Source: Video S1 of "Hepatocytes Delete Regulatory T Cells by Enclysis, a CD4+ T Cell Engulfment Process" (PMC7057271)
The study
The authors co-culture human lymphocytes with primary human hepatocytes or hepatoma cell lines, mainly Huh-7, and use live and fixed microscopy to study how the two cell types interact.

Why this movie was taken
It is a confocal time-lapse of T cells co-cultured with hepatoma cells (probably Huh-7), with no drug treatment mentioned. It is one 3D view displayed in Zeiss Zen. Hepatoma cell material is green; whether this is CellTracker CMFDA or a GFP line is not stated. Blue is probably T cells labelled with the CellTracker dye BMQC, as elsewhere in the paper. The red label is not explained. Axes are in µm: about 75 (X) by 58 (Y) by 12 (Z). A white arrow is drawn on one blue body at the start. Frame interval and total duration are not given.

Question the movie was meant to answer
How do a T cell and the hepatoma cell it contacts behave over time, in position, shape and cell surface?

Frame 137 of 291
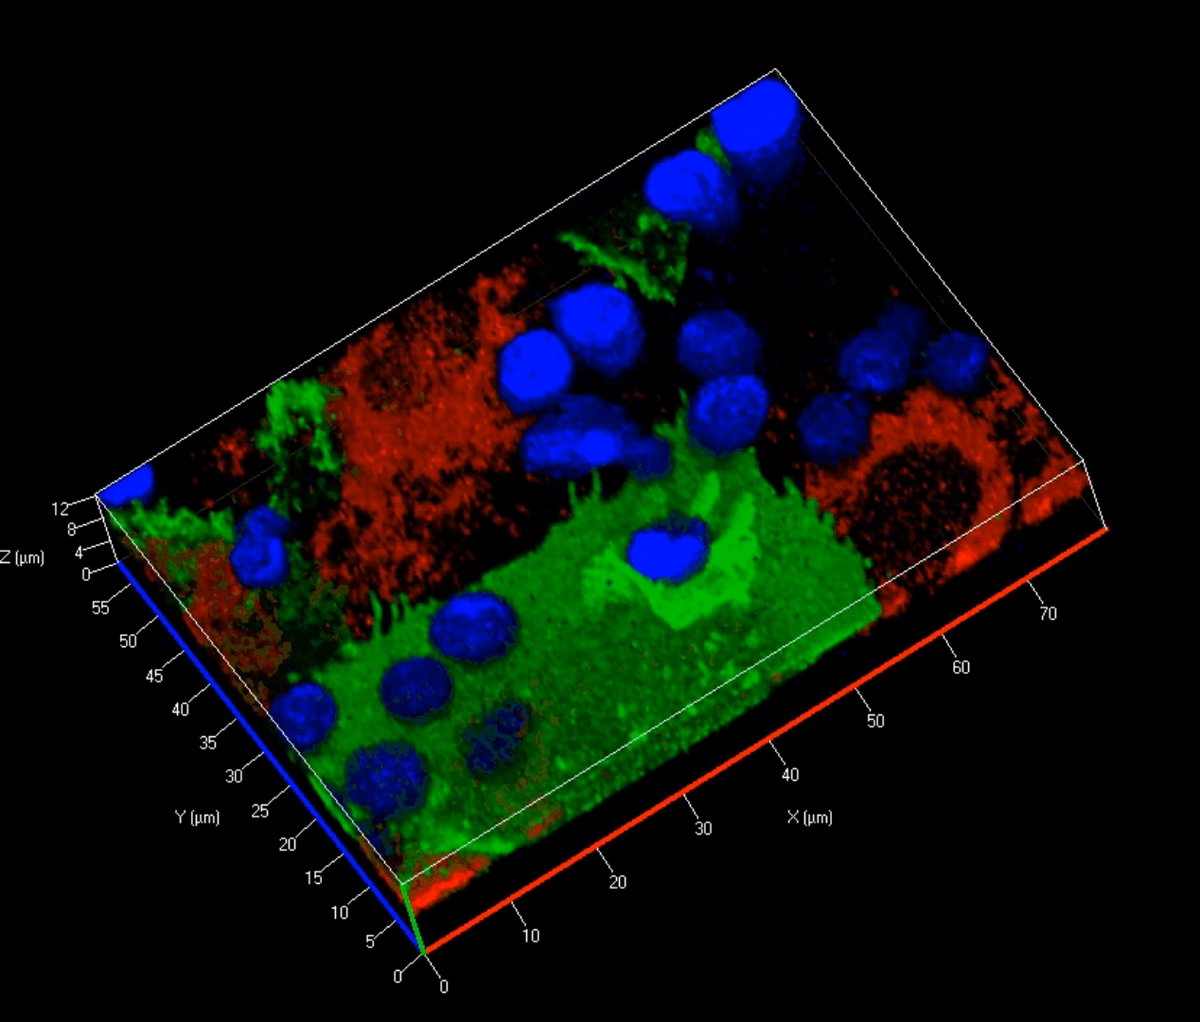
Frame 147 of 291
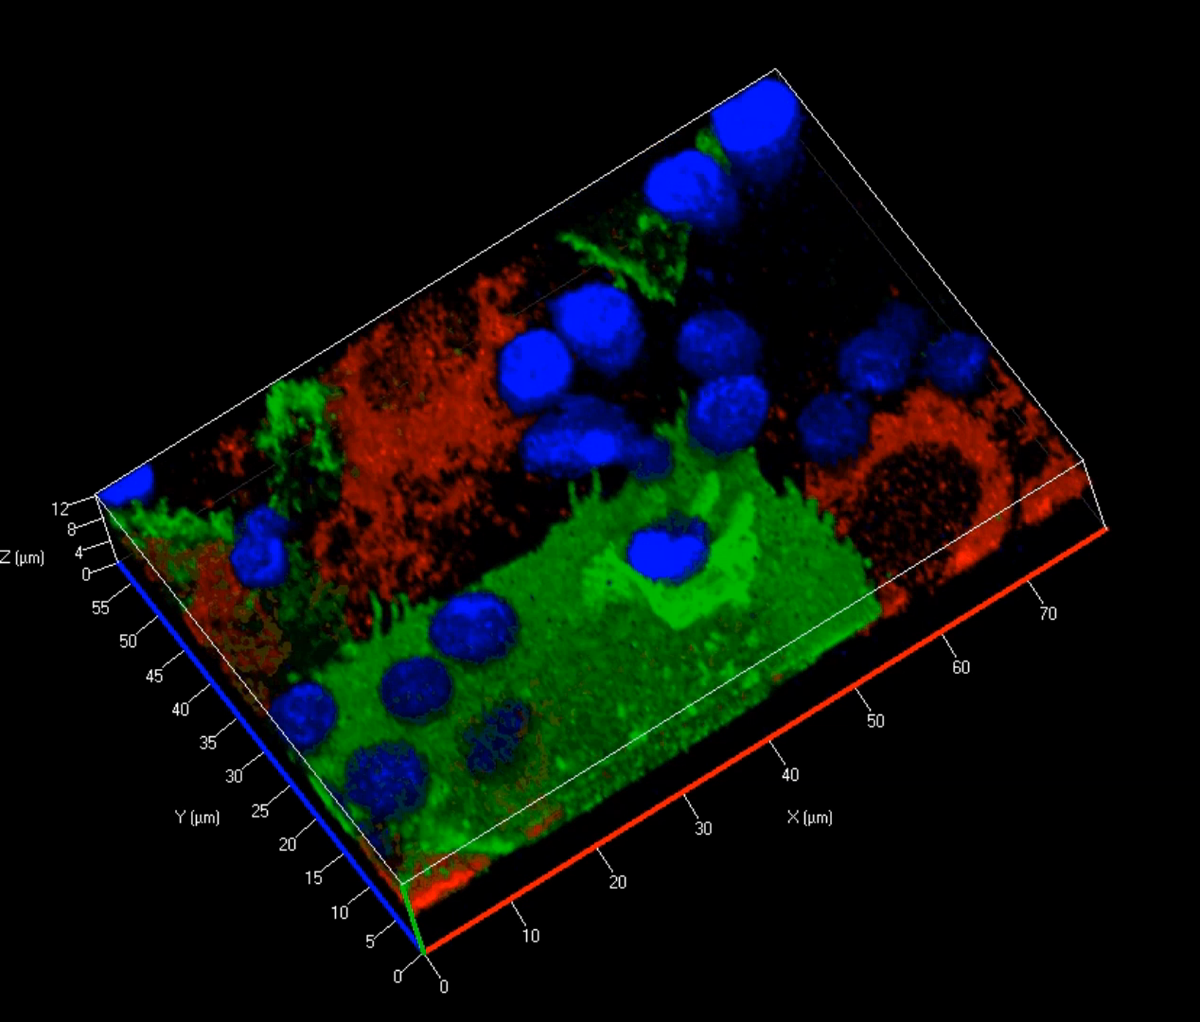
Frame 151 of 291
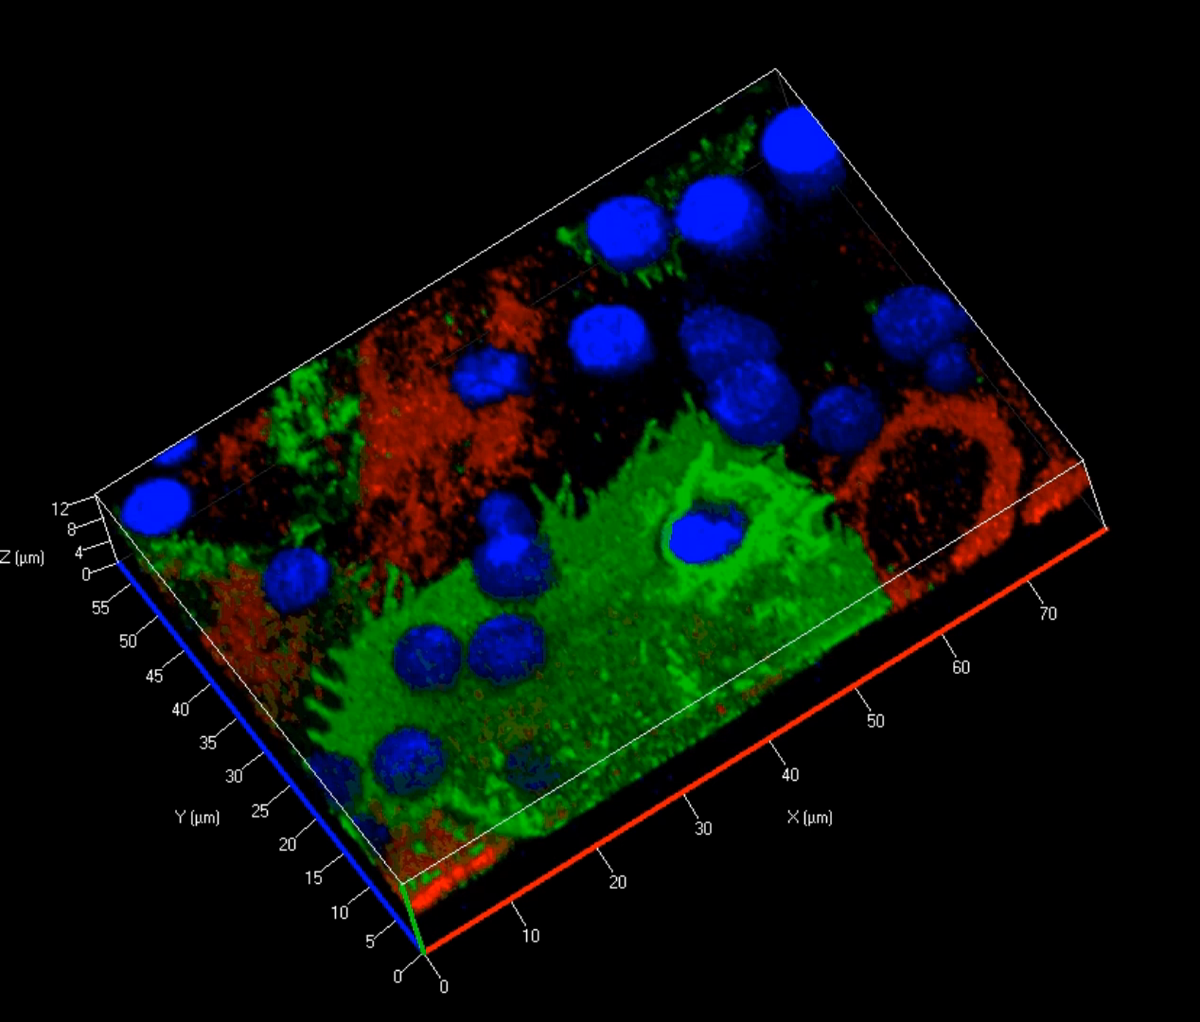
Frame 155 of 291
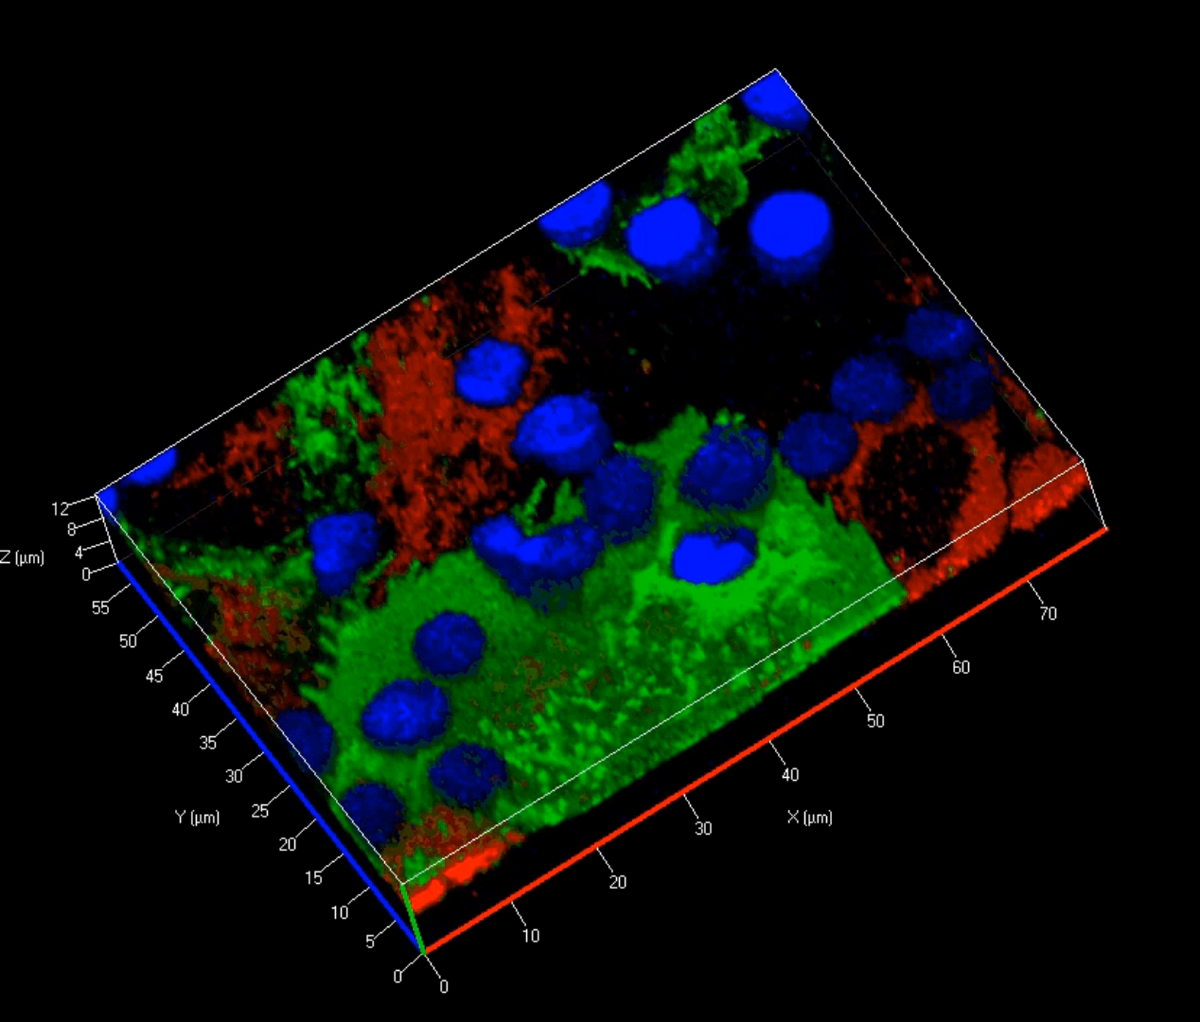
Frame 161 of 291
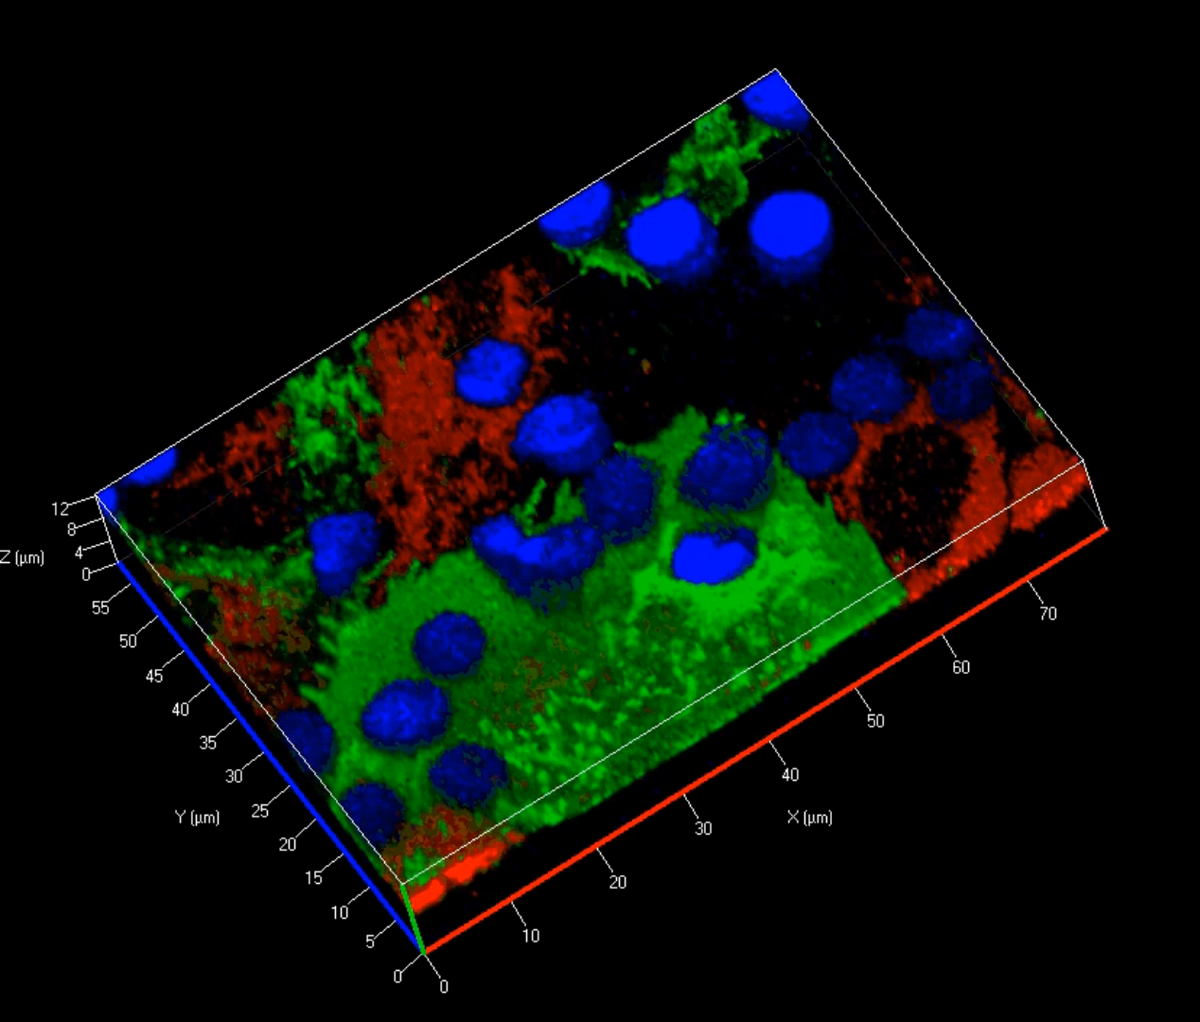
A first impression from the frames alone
The hepatoma wall is rebuilt around a T cell that keeps moving, as a travelling cup. Seen: the T cell shifts by several µm between time points. The hepatoma relief beside it changes from a broad fold (137) to a near-complete collar (151), a partial sheet (155), a branched ring (165) and a thin, even ring (167), each time at the T cell's new position. Known: phagocytic cups usually close around a cargo that is fixed or being pulled in. Inference: the host may try repeatedly to wrap a mobile target, or the T cell may push up a rim as it crawls. Repeated failure before success would be an unusual route to capture of a living cell.

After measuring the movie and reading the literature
Liver-cell wall stays with a shifting T cell
In stacks taken about ten minutes apart, a liver tumour cell had raised membrane beside one T cell at each new position (6 of 6 stacks, one event), closing from a fold to a ring as the T cell sank in, but the pictures are too far apart to show whether one wall travelled or new walls formed.

The tests that would decide this finding cannot be run here: no fast imaging, no host actin label, no bead, no block of T-cell motility, no tracked crawling T cell that escapes. What can be said concerns one T cell on one hepatoma cell.

The movie is 11 stacks, each held for several frames. Video S4 appears to render the same event and carries a clock: stacks are about 9.8 minutes apart. Frames 137-171 cover five stacks, about 40 minutes.

The bright T cell moves 8.4, 3.8, 2.6, 6.5, 5.6 and 4.5 µm between the first seven stacks, then nearly stops; neighbouring hepatoma regions shift by at most 1.8 µm. Host membrane is raised at it in 6 of 6 stacks, covering 0.36, 0.69, 0.81, 0.69, 0.81 and 0.56 of its rim. It exceeds all other T-cell footprints in the same stack (20 in total, hand-picked, unlinked) at all five thresholds tried. The gap narrows at loose thresholds, where other footprints reach 0.55, and at the strictest the target falls to 0.28 at t5. Whether those other cells were crawling is unknown.

The rendering shows fold, U-shaped cup, collar, ring, then a dome with a narrowing mouth. Side views show the T cell in a green-lined pocket with host cytoplasm beside it. 'Repeated failure' rests on one dip, at t3, which disappears at the strictest threshold. The stack ceiling cuts through T cell and wall, so some shape change is a matter of where they are cut.

The supplement gives the labels for this set-up: CD81-GFP membrane, CMTPX cytoplasm, BMQC T cells. The paper says Videos S1-S4 show lamellipodium-like structures capturing T cells. Figures 1-3 and Supplementary Figures 1, 3 and 4 do not plot the wall over time, and I found no comment on target movement in the passages read; Figures 4-7 were not opened.

Ruffles turn over within minutes (established knowledge), so ten-minute gaps cannot separate re-forming ruffles from one travelling cup. I favour re-forming ruffles (inference). A passively pushed rim is less likely because its thick side does not keep to the front. The nearest kind is endothelial membrane raised at crawling leukocytes and docking structures (abstract).

There is no independent repeat in five movies. The wall at each position stands for this event; a travelling cup is unresolved; repeated failed attempts are not supported.

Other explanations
(1) One continuous cup translated with the T cell (about 15%). For: a wall in 6 of 6 stacks. Against: shape and thick side change between stacks. Cannot be excluded at 10-min spacing.
(2) The T cell pushes up a rim as it crawls (about 10%). For: it moves and touches the wall. Against: 20 of 20 other footprints have less wall than the target in the same stack, but whether those cells were crawling is unknown, so this is weak; the thick side does not keep to the front (behind the coming move at t0, ahead of or beside the last move at t1-t2, opposite the coming move at t3).
(3) Stack ceiling and display threshold make the shape changes (about 5% as the whole explanation, likely for part). For: T cell and wall are cut at z 12 µm; host base drifts from z about 6 to 3 µm late in S2; coverage depends on the cut. Against: fold-to-ring is also in the IMARIS view, though apparently from the same data.
(4) Different T cells, each with its own wall (about 5%). For: neighbours cannot be linked. Against: one walled, brighter cell per stack, steps at most 8.4 µm.

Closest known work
Nearest opened: PMC7057271 (source, opened in passages and figures): same event; lamellipodia capture live CD4 T cells. Left as new: only that, in 1 event, the wall was at the T cell in 6 of 6 stacks while it shifted 2.6-8.4 µm per ~10 min, which I did not find described.
PMC8437435 (opened in passages): leukocytes crawl to host apical protrusions and pass under them. Same: host membrane raised at a crawling leukocyte. Differs: endothelium, crossing rather than retention, at junctions.
PMC7247839 (opened in passages; same group's review): enclysis with ruffling, blebs and lamellipodia; no moving cup there.
PMC8089374 (opened by keyword): no match for lamellipod, bleb, ruffl, crawl or motil.
PMC4701507 (abstract only): tetraspanin/ICAM-1 platforms become docking structures that engulf the leukocyte. Differs in cell type and outcome.
PMC7948798 (abstract only): phagocytic cups on red cells in 2-3 min; cargo not motile.
PMC2173557: attempted, not in the open collection.

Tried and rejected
Phase correlation failed on a function argument, rerun in a check. Automatic footprint segmentation found no controls at t0-t5; hand-picked footprints were used and swept over five thresholds. The first S2 crop cut off its top, redone in a check. Tracking neighbours was dropped: 10-min steps make links unreliable, so there is no control speed. Among 14 footprints at t6-t10 the values are 0.00-0.17 at the 0.60 cut, the highest from the cell that lies where S3 later shows a crescent.

